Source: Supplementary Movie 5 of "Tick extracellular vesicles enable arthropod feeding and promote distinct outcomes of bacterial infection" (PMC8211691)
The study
The authors purify extracellular vesicles from tick cell lines, salivary glands and saliva, and test what these vesicles do in tick feeding, in mammalian skin immunity and in bacterial infection. They use RNA interference against SNARE genes to try to alter vesicle release.

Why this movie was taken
It is a nanoparticle tracking analysis (NanoSight) recording of vesicles from Ixodes scapularis ISE6 cells transfected with small interfering RNA against the SNARE gene vamp33. Cells were transfected for 24 h, then released vesicles into vesicle-free medium for 18 h at 34 °C; these were purified by centrifugation, 0.22 µm filtration and ultracentrifugation, and resuspended in PBS. No cells are in view. There is one greyscale panel and no described fluorescent label; in this method, particles in liquid appear as spots of scattered light, and their movement is used to estimate size and concentration. A separate movie shows the scrambled-RNA control. Frame interval, dilution and scale are not given.

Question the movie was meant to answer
What are the number and size distribution of particles released by cells given vamp33 small interfering RNA, compared with the scrambled control?

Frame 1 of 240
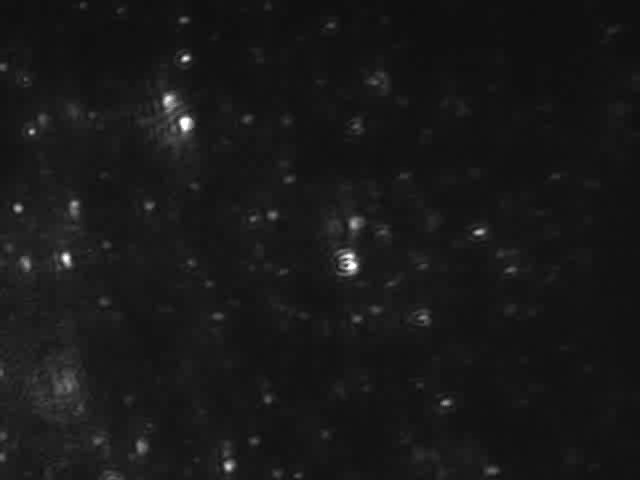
The tick cells have already done their part: these spots are particles that ISE6 cells shed into the medium over 18 h after vamp33 small interfering RNA, now suspended in PBS. Extracellular vesicles are membrane-bound packets of protein, lipid and RNA. Exosomes form inside multivesicular bodies and escape when those bodies fuse with the plasma membrane; microvesicles bud directly from it. SNARE proteins drive membrane fusion, and vamp33 presumably acts as a vesicle-side SNARE, so losing it could reduce exosome release while sparing budding, or leave output unchanged if other SNAREs substitute. The comparison with scrambled RNA tests this.

Particles are plainly still present, with dozens of separate scatterers in view, so the treated cells did not stop releasing material, although how far vamp33 was silenced cannot be seen here. The population looks mixed: many faint points and a few very bright ones. Scattering rises steeply with size, so the bright ones are probably larger vesicles or clumps formed during pelleting, though rings and haze also reflect particles out of focus. Without a label, protein aggregates could pass as vesicles. Sizing must await their Brownian motion, since smaller particles diffuse faster.

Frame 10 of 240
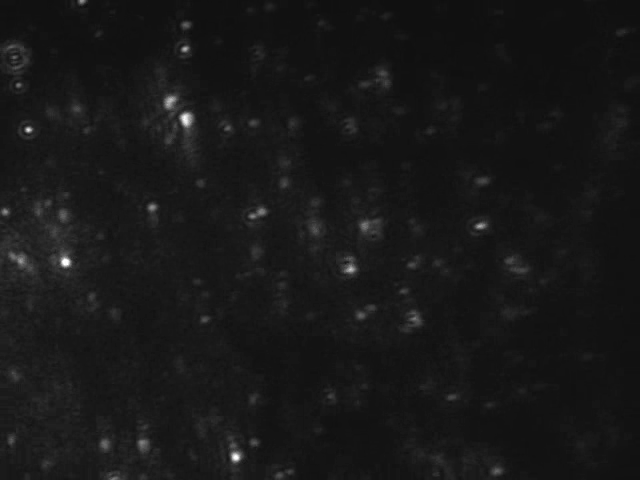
The released particles are now showing Brownian motion: water molecules knock each one about at random, and nothing propels them. Neighbours shift by small amounts in different directions, with no common heading, so bulk flow contributes little here and these displacements can report size. The brightest pair stays near where it was, but elsewhere the faint and bright members that can be followed move by similar amounts. Brightness therefore does not yet sort the vesicles by size, and the faint ones lost from view may simply be dim or leaving the thin focal layer.

The two brightest neighbours remain close but separately resolved, and the upper one nearly vanishes at frames 3 to 5, then recovers. Their light probably interferes, or they bob in depth or tumble, so brightness alone is a poor size measure. Two fainter particles near mid-field drift together until they almost touch. That could be early clumping, but chance overlap at different depths is equally possible; only continued joint movement would show binding. Nothing here yet indicates whether vamp33 silencing altered release.

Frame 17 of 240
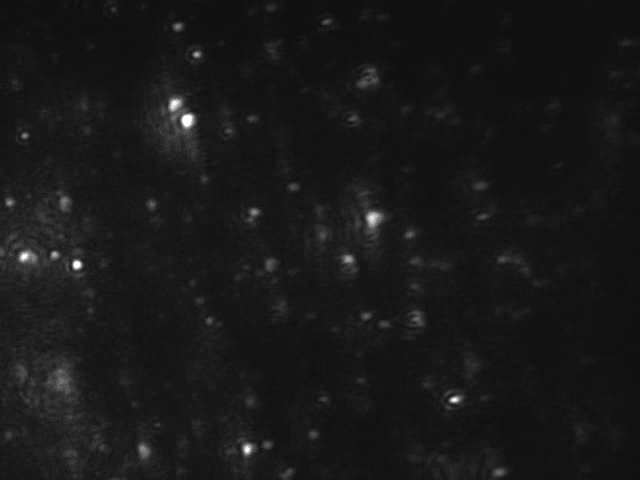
The particles from the vamp33-silenced tick cells keep diffusing independently, and this interval argues against the early clumping raised earlier. Of two close pairs near mid-field, one merges into a single spot and then separates, while the other remains overlapped. Another bright spot, at the edge nearest the haze, resolves into two particles that move steadily apart. These look like chance crossings in projection, without stable binding, although vesicles already clumped during pelleting would not be revealed this way.

Particles also diffuse in depth. One below mid-field goes from faint to bright within a frame and stays bright, and a diffuse one near the centre sharpens more gradually, while others fade. So the visible count samples a thin layer with constant exchange, and an appearance is not new release.

The brightest pair briefly trades brightness, then reverts, and shifts less than several dimmer neighbours, consistent with slow-diffusing large particles or aggregates. Any effect of vamp33 remains undecided.

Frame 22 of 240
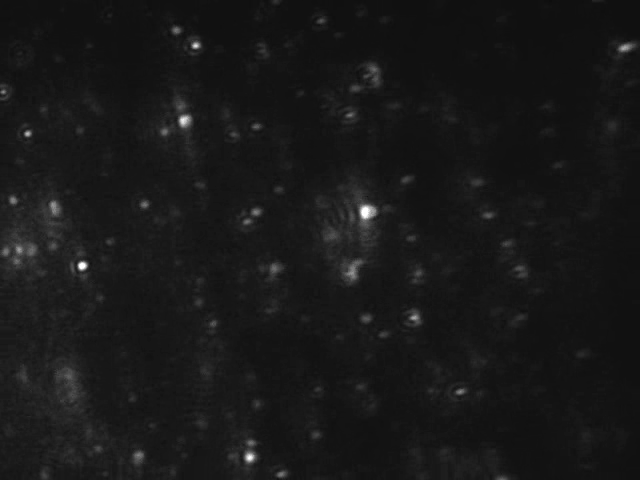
The silenced cells' particles keep diffusing, and the long-lived bright pair now behaves as two separate scatterers. One dims for a single frame and recovers, then its partner fades to faint haze at 21 to 22 while the first stays bright and nearly in place. The same member faded and returned at frames 3 to 5, so interference between their scattered light, or tumbling, explains this at least as well as diffusion out of the focal layer. A third, dimmer particle appears beside them at frame 20 and stays. This weakens the idea that the pair is one rigid aggregate, but each member could still be a large vesicle or a clump.

The mid-field pair that had stayed overlapped now resolves into two spots that turn about each other yet remain close. A loosely joined, tumbling doublet and two independent neighbours both fit, so binding is still open there.

Near the hazy edge, one bright scatterer gives way to a row of dim spots. Shifting interference among neighbours, some out of focus, explains this more readily than a vesicle breaking up. Particles also enter as others fade, with no obvious net loss, so vamp33's effect remains unresolved.

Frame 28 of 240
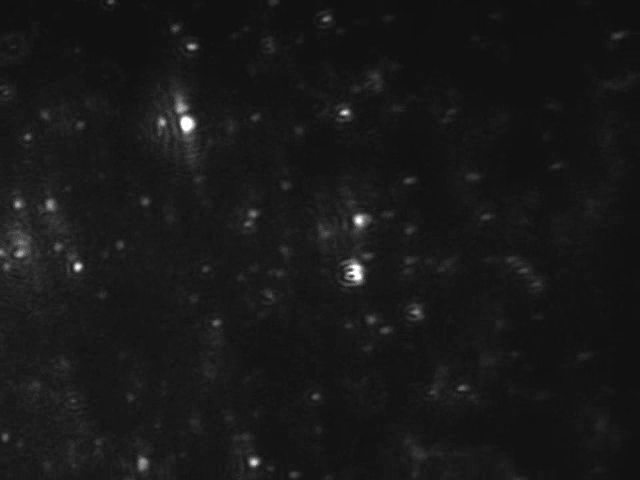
The particles released by the silenced cells keep diffusing, and the faded member of the long-lived bright pair returns in the very next frame at almost the same place. The two then trade brightness repeatedly, ending with the lower one dominant. Interference between their light, or tumbling of irregular particles, fits such fast reversals better than loss to depth, and lasting proximity keeps open the possibility that they are loosely joined. The dimmer third particle stays resolved to one side throughout, as a separate neighbour would.

The mid-field doublet also stays together, but its spacing widens and narrows as it turns, which argues against a rigid dimer; a flexible tether or two slow neighbours would both fit.

Below the central bright particle, the striped scatterer seen since frame 1 fades to a hazy patch by 26 and flares strongly over the last two frames. It is probably a large vesicle, clump or several overlapping particles, with changing depth or interference raising its signal; growth or fusion is not needed to explain it. None of this separates vamp33 silencing from the control.

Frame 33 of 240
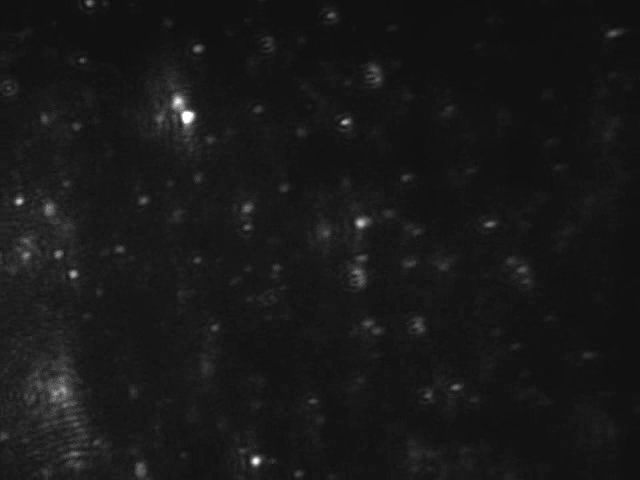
The silenced cells' particles continue to diffuse, and the mid-field doublet now looks less like a bound pair. Its members separate over these frames to nearly twice the spacing they had at frame 28, more simply explained by two independent neighbours than by a tether, though a loose link is not excluded.

The long-lived bright pair can also change together: the upper member weakens to 30, both flare at 31 and 32, then both fall back while staying adjacent. Shared changes could come from interference or from moving together through the light sheet, so they do not prove binding.

The striped scatterer below the central particle stays strong for two frames, then fades to a dim stack. This reversal supports changing depth or interference over growth or fusion. A fringed haze flashes up in the last frame near the hazy edge, as a weaker one did in earlier frames. It is probably light from a large or aggregated particle out of focus, not newly released material. Vamp33's effect on output remains unresolved.

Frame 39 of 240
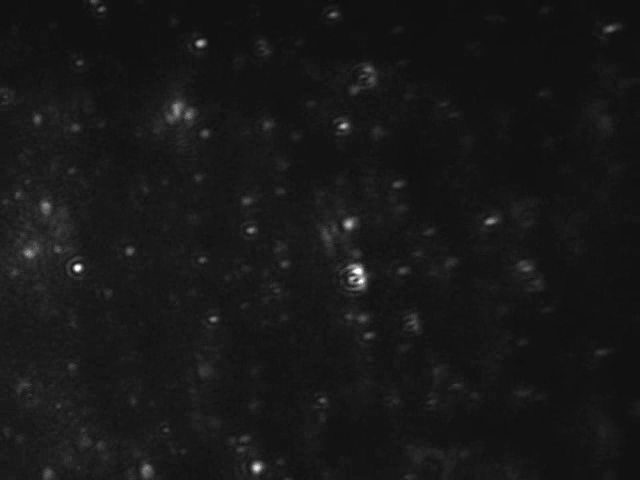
The silenced cells' particles continue to diffuse without a shared heading: over these frames the central bright particle shifts sideways toward the side where the bright pair lies, while many others move less and in different directions. One track this short cannot give a size.

The dimmer third particle has closed in on the bright pair, so three lobes show at 36. They flare into one dominant spot for two frames and fall back to three dim lobes in almost the same place. Its independent approach favours three neighbours whose scattered light interferes over one rigid aggregate, though the two bright members could still be joined. The striped scatterer below the central particle also brightens, fades and brightens again in place, so neither change suggests fusion or growth.

The mid-field doublet widens further and stays apart, strengthening the case for independent neighbours. The fringed haze weakens, returns once and is gone at the end, consistent with an out-of-focus particle. Vamp33's effect on release is still undecided.

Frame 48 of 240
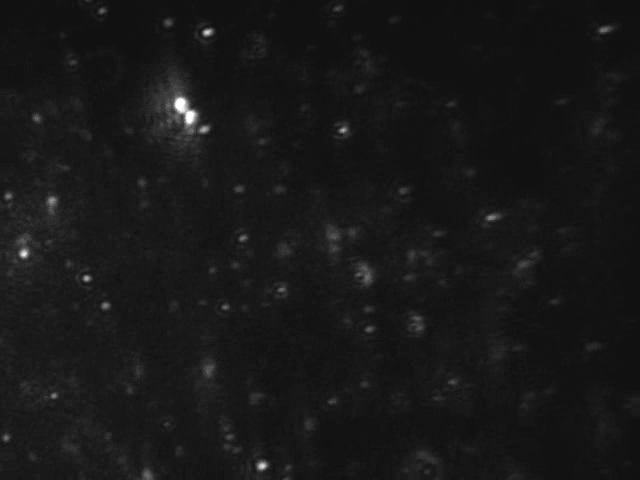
The silenced cells' particles keep diffusing in three dimensions, and the thin layer that scatters light into focus is again trading its members. The central bright particle holds until about frame 43, then dims to a faint patch, most simply by leaving focus. The striped scatterer below it is strong at 41, weakens from the next frame and stays weak while holding its place; after its earlier reversals, interference is as likely as depth. Nothing shows vesicles bursting.

The three-lobed group first flares in one lobe, dims, then brightens in two adjacent lobes that keep nearly the same orientation. A small particle beside them drifts slightly closer but stays resolved, so neither attachment nor growth is shown.

Two mid-field neighbours, probably the former doublet, separate to well over their starting distance, further favouring independent diffusion. The fringed haze at the hazy edge flashes again at 41 and fades by 48, while a different scatterer, further along the lower edge, settles into a ringed disc. Both look like large particles out of focus. Vamp33's effect still needs counts and the control.

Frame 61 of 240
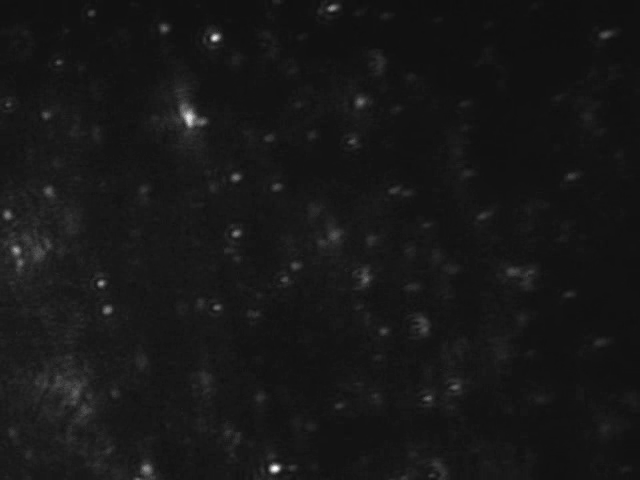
The silenced cells' particles still diffuse without a common heading: over these frames several sharp ones shift toward opposite sides of the field, while the striped scatterer barely moves, as expected if it is a large vesicle or clump.

That scatterer flares strongly in place by frame 50, then fades, with a partial rebound near frame 59. Fast reversals in its fringes favour interference within an aggregate or among overlapping particles, perhaps with some change of depth.

In the bright cluster, two lobes draw close, separate again, then give way to one dominant spot that flares and dims, so turning or flexing of several joined particles fits, as does interference between close neighbours. The small particle beside it first moves away, then closes in until their images touch. That could be early attachment or overlap in projection; only sustained joint movement would distinguish them. Vamp33's effect remains unresolved.

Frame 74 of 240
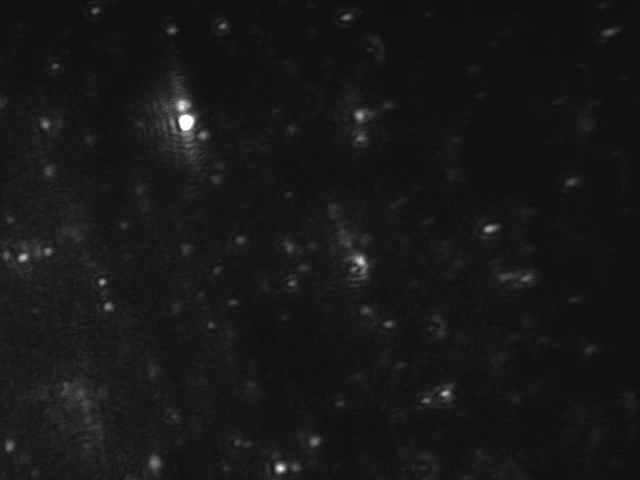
The particles from the silenced cells keep diffusing independently, and this interval weakens the possible attachment beside the bright cluster. The small particle whose image touched it at frame 61 is resolved again by frame 63, and its gap then widens and narrows, so the contact was probably overlap in projection. It stays close throughout, so a loose link is not excluded.

The cluster itself dims at frame 65, then flares into two lobes, with the lower one ending far brighter. The lobes keep roughly the same spacing and tilt slightly, which suits a few joined vesicles or an aggregate turning slowly. Reversible interference can explain the flare, so it does not show growth.

Elsewhere, two neighbouring pairs move closer but remain resolved, as random walks allow. Near mid-field one fringed scatterer strengthens while a striped one below it weakens and shifts, so large particles are also changing depth or orientation. With particles entering and leaving focus, vamp33's effect on release remains undecided.

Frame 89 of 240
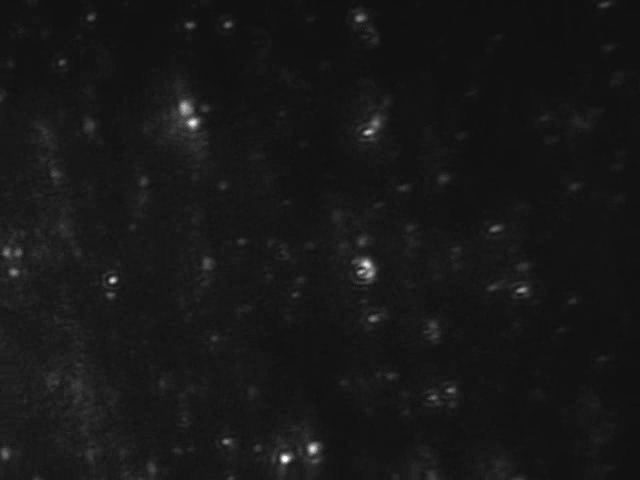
The silenced cells' particles keep diffusing, and the bright cluster again behaves as a lasting group of scatterers. It dims by frame 77, flares first in its upper lobe, then equally in both, and dims, flares and fades again by frame 87. The lobes keep similar spacing while their axis tilts further, so slow turning of a few joined vesicles or an aggregate fits, as do two slow neighbours, with interference setting brightness. The small particle beside it fades from view around frame 84. A spot near the upper lobe is a second particle, because both show at once at frames 82 and 83. No stable link is supported.

Three other pairs draw closer, one until its images touch, but none merges into a lasting single spot. Random encounters explain this without fusion. The central striped scatterer fades, then ends as a bright ringed disc, another reversible change of depth or interference. Vamp33's effect on release remains undecided.

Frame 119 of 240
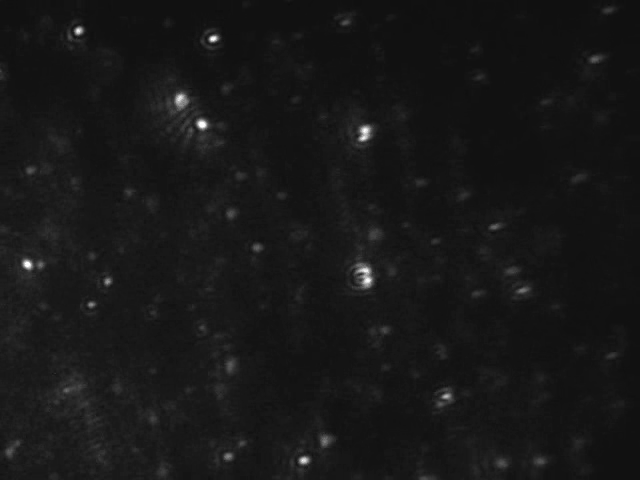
The silenced cells' particles keep diffusing, and the bright cluster now looks much less like joined vesicles. Its two lobes drift apart unevenly until their spacing has nearly doubled, more than turning or flexing of a tight aggregate readily explains. I over-read their long proximity: two slow, independently diffusing particles now fit better, each possibly large or itself a clump, though a loose tether is not excluded. Fringes appear between them as they separate while brightness switches from one to the other and back, supporting interference between their scattered light.

The bright pair near the lower edge shows the reverse sequence. Its members approach, touch around frame 104, then move apart to about their starting distance, so this close encounter produced no lasting binding or fusion. A mid-field particle sharpens by frame 94 and fades by 119, probably by crossing the focal layer. The central striped scatterer weakens and recovers twice in place, without evidence of growth. Vamp33's effect remains undecided.

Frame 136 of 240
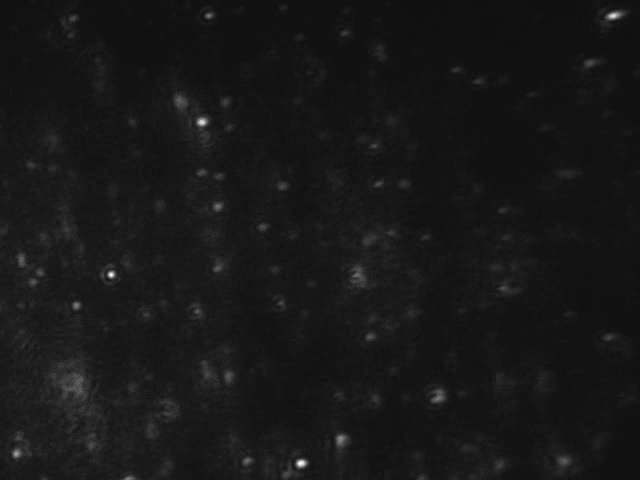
The silenced cells' particles keep diffusing, and random walks bring neighbours together and apart at very different rates. Two faint particles below the former bright cluster close from frame 119 to about 128, then separate to roughly twice that spacing by 136, while the cluster's two members end almost where they began. The faint pair could be small vesicles, but across the field faint and bright particles move by similar amounts in these frames, so dimness alone does not mark a small vesicle. The cluster's members are probably unusually large or clumped.

The cluster's separation has not continued, so my case for two freely diffusing particles was too strong; two slow neighbours fit as well. The upper member stays dim and flickers in place, while the lower stays bright apart from brief dips, as at 124 and 130. The central striped scatterer flares only near frame 130. Both are reversible optical changes, not growth.

The bright pair near the lower edge moves further apart, confirming that its earlier contact did not bind it. The bright particle above the striped scatterer shifts and fades, probably leaving focus, while others brighten. Vamp33's effect remains undecided.

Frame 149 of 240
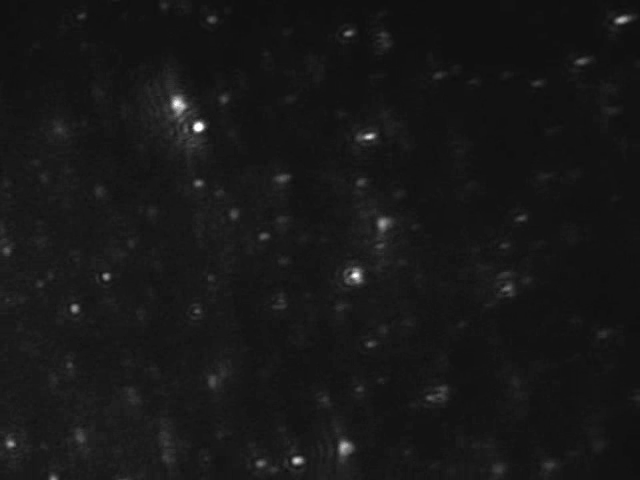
The silenced cells' particles keep diffusing independently, and one encounter is worth following. Above the central striped scatterer, two faint particles merge into a streak at 141, split again by 142, close in unevenly once more and end as one brighter, elongated spot. Attachment is possible, but this pair has already come apart once, so overlap in projection with their light summing or interfering is the simpler reading. Fusion is not shown.

The former bright cluster's two members shift slightly in the same direction and end at about the same spacing, while small particles below them move different ways. Slow diffusion of large particles, perhaps loosely linked, fits this. The upper is mostly dim and fringed, but flares at 141 for a single frame and again at the end.

The striped scatterer brightens at 138 and most strongly at 144, then varies in place, while the haze near the field's edge flickers and weakens, probably out-of-focus light from a large particle. Neither change reports growth or lost output, so vamp33's effect remains undecided.

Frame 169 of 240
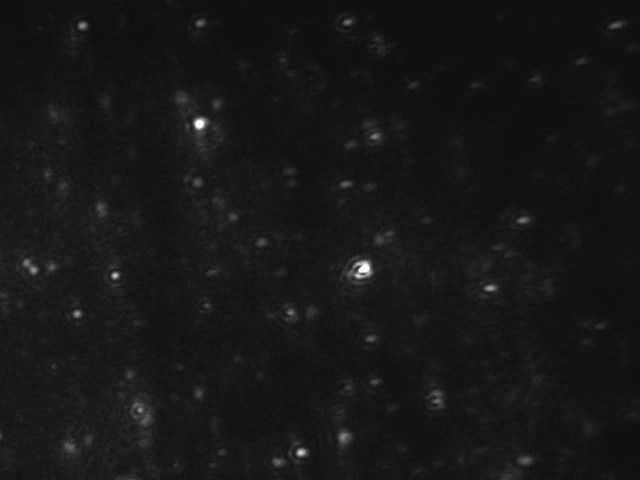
The silenced cells' particles keep diffusing, and the encounter flagged last time ends without attachment. The elongated spot well above the central striped scatterer splits briefly at 152 and stays split from about 160 as a small particle and a ringed neighbour, which then drift further apart, so overlap in projection explains their brief union better than fusion. A new close approach develops near the opposite edge, where two small particles narrow their gap until they nearly touch by frame 169; the earlier separations advise waiting before calling it binding.

In the former bright cluster, the upper member collapses to haze at 156, is bright again at 158 and 165, and is dim in between, while the lower mostly stays bright nearly in place. Changes that reverse within one or two frames favour interference over a lasting shift in depth. The striped scatterer flares, collapses by frame 156 and recovers in place, again without growth. Elsewhere, a blurred streak sharpens into a ringed disc, probably a large particle moving nearer focus. Vamp33's effect remains undecided.

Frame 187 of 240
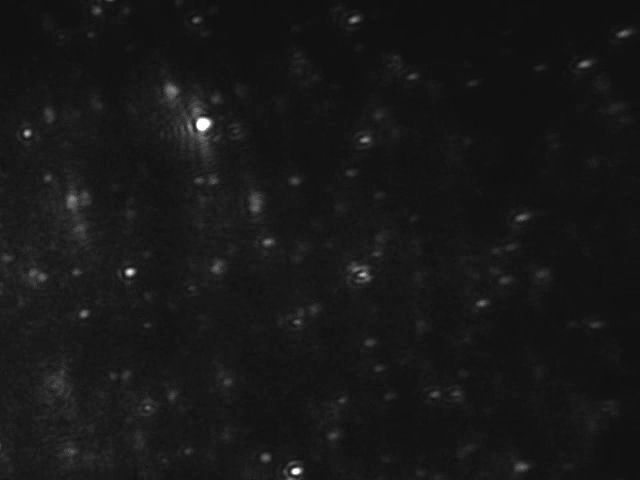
The silenced cells' particles keep diffusing independently, and a new encounter develops between the former bright cluster and the central striped scatterer. Two small particles close in steadily from about frame 178 and end as one brighter, elongated spot at 187. Attachment is possible, but overlap is the simpler reading: just below the cluster, another pair closes from 180, merges into one streak at 185 and is split again by 187.

Separation is also seen near the lower edge, where a striped, stacked scatterer elongates and then resolves into two ringed particles. Two overlapping neighbours drifting apart explain this better than a vesicle dividing. The near contact flagged at frame 169 yields no lasting bright doublet.

In the former bright cluster, the hazy upper member ends about half as far again from the lower one, which weakens my suggestion of a loose link. The lower flares and dims repeatedly in place, as does the striped scatterer, again without showing growth. A ringed disc fades while a sharp particle enters near the field's edge, both probably by diffusion in depth. Vamp33's effect remains undecided.

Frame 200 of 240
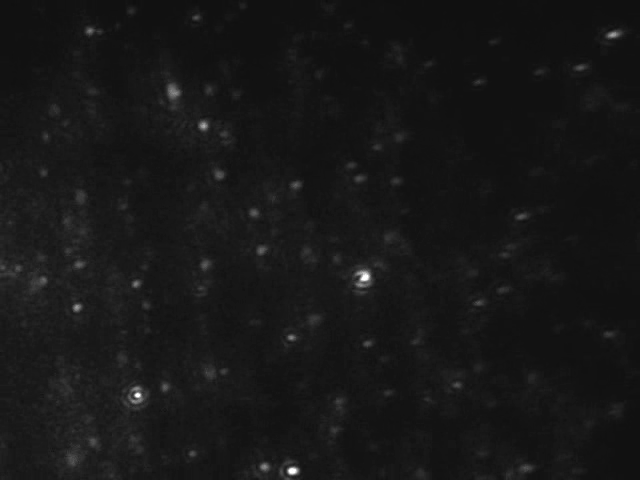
The silenced cells' particles keep diffusing, and the encounter flagged last time again ends as overlap. The elongated spot between the former bright cluster and the striped scatterer resolves into two by about frame 191 and stays split at 193, after which only one remains clear. Neither attachment nor fusion is needed to explain it.

The pair just below the cluster that overlapped and split before closes in again: well apart at 188, its members touch by 192 to 193, and from 194 to 200 show as one compact spot. They could have bound, but one may equally have left focus or lie in line with the other.

The cluster's lower member is bright to 197 and collapses at 198 almost in place, too like its earlier flickers to be loss of the particle. The striped scatterer dims and recovers similarly. Toward the lower edge, a faint ringed disc becomes a bright ringed particle by 189 and then fluctuates, probably having diffused nearer the focal layer. Vamp33's effect remains undecided.

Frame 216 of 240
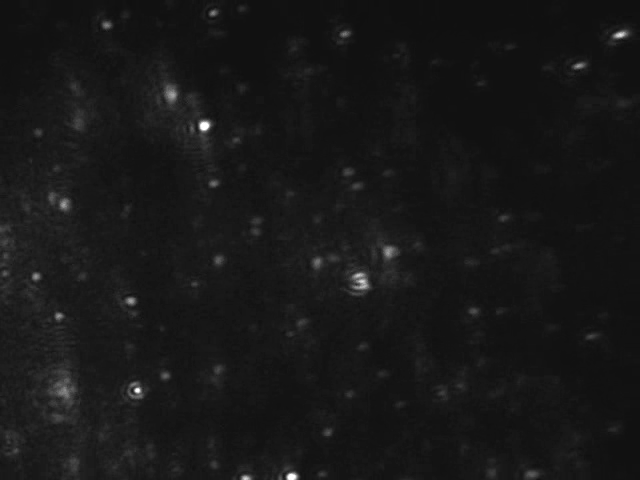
The silenced cells' particles keep diffusing independently, and the possible binding below the former bright cluster loses support. The compact spot drifts away from the cluster as a single small particle, and from 207 to about 212 two faint spots show behind it, nearer the cluster. One could be its former partner coming back into focus, though newcomers would look the same. Another close pair, above the striped scatterer, merges from 204 to 207 but resolves again by 208, one more overlap in projection.

Midway between the cluster and the striped scatterer, two small particles close in by 208, part slightly, then nearly touch by 216. They remain resolved, and the uneven approach suits random walks better than attraction.

Beside the striped scatterer, two hazy particles sharpen and stay visible, probably by diffusing into the focal layer. The scatterer itself flares at 213 and falls back to stripes by 216, while the cluster's lower member flares at 205 and again at 216 almost in place. Those fast reversals suit interference better than growth. Vamp33's effect remains undecided.

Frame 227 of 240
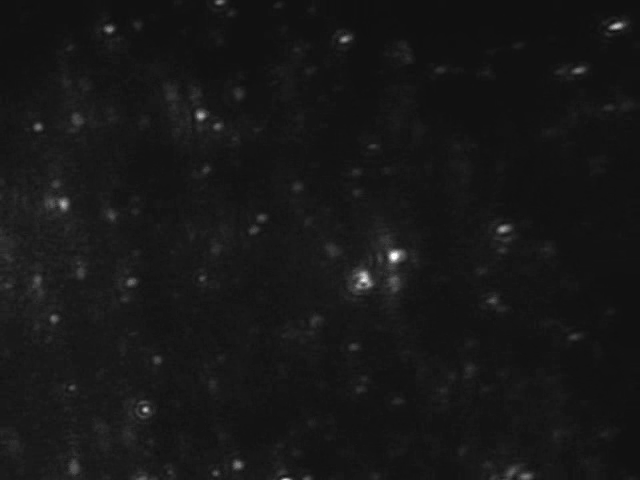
The silenced cells' particles keep diffusing independently, but one pair now meets part of the earlier test for binding, sustained joint movement. Level with the striped scatterer, toward the hazy edge, two small particles are clearly split by 218, then shift together toward the former bright cluster. Their gap widens by 220 and narrows by 223, so they are not rigidly fused; a loose link or coincident random walks both fit. Bulk flow is less likely, because the nearby ringed particle drifts the opposite way while its own small neighbour moves off from it.

The pair above the striped scatterer nearly merges around 220 and then parts further than before. The near-touching pair midway to the cluster opens to more than twice its gap by 220 to 225, then closes most of the way by 227, again as independent walkers would.

The striped scatterer's neighbour becomes sharper, probably by moving deeper into the focal layer. The lower-edge haze weakens at 221, returns, then vanishes at 226 to 227, so that loss may be only optical. Vamp33's effect remains undecided.

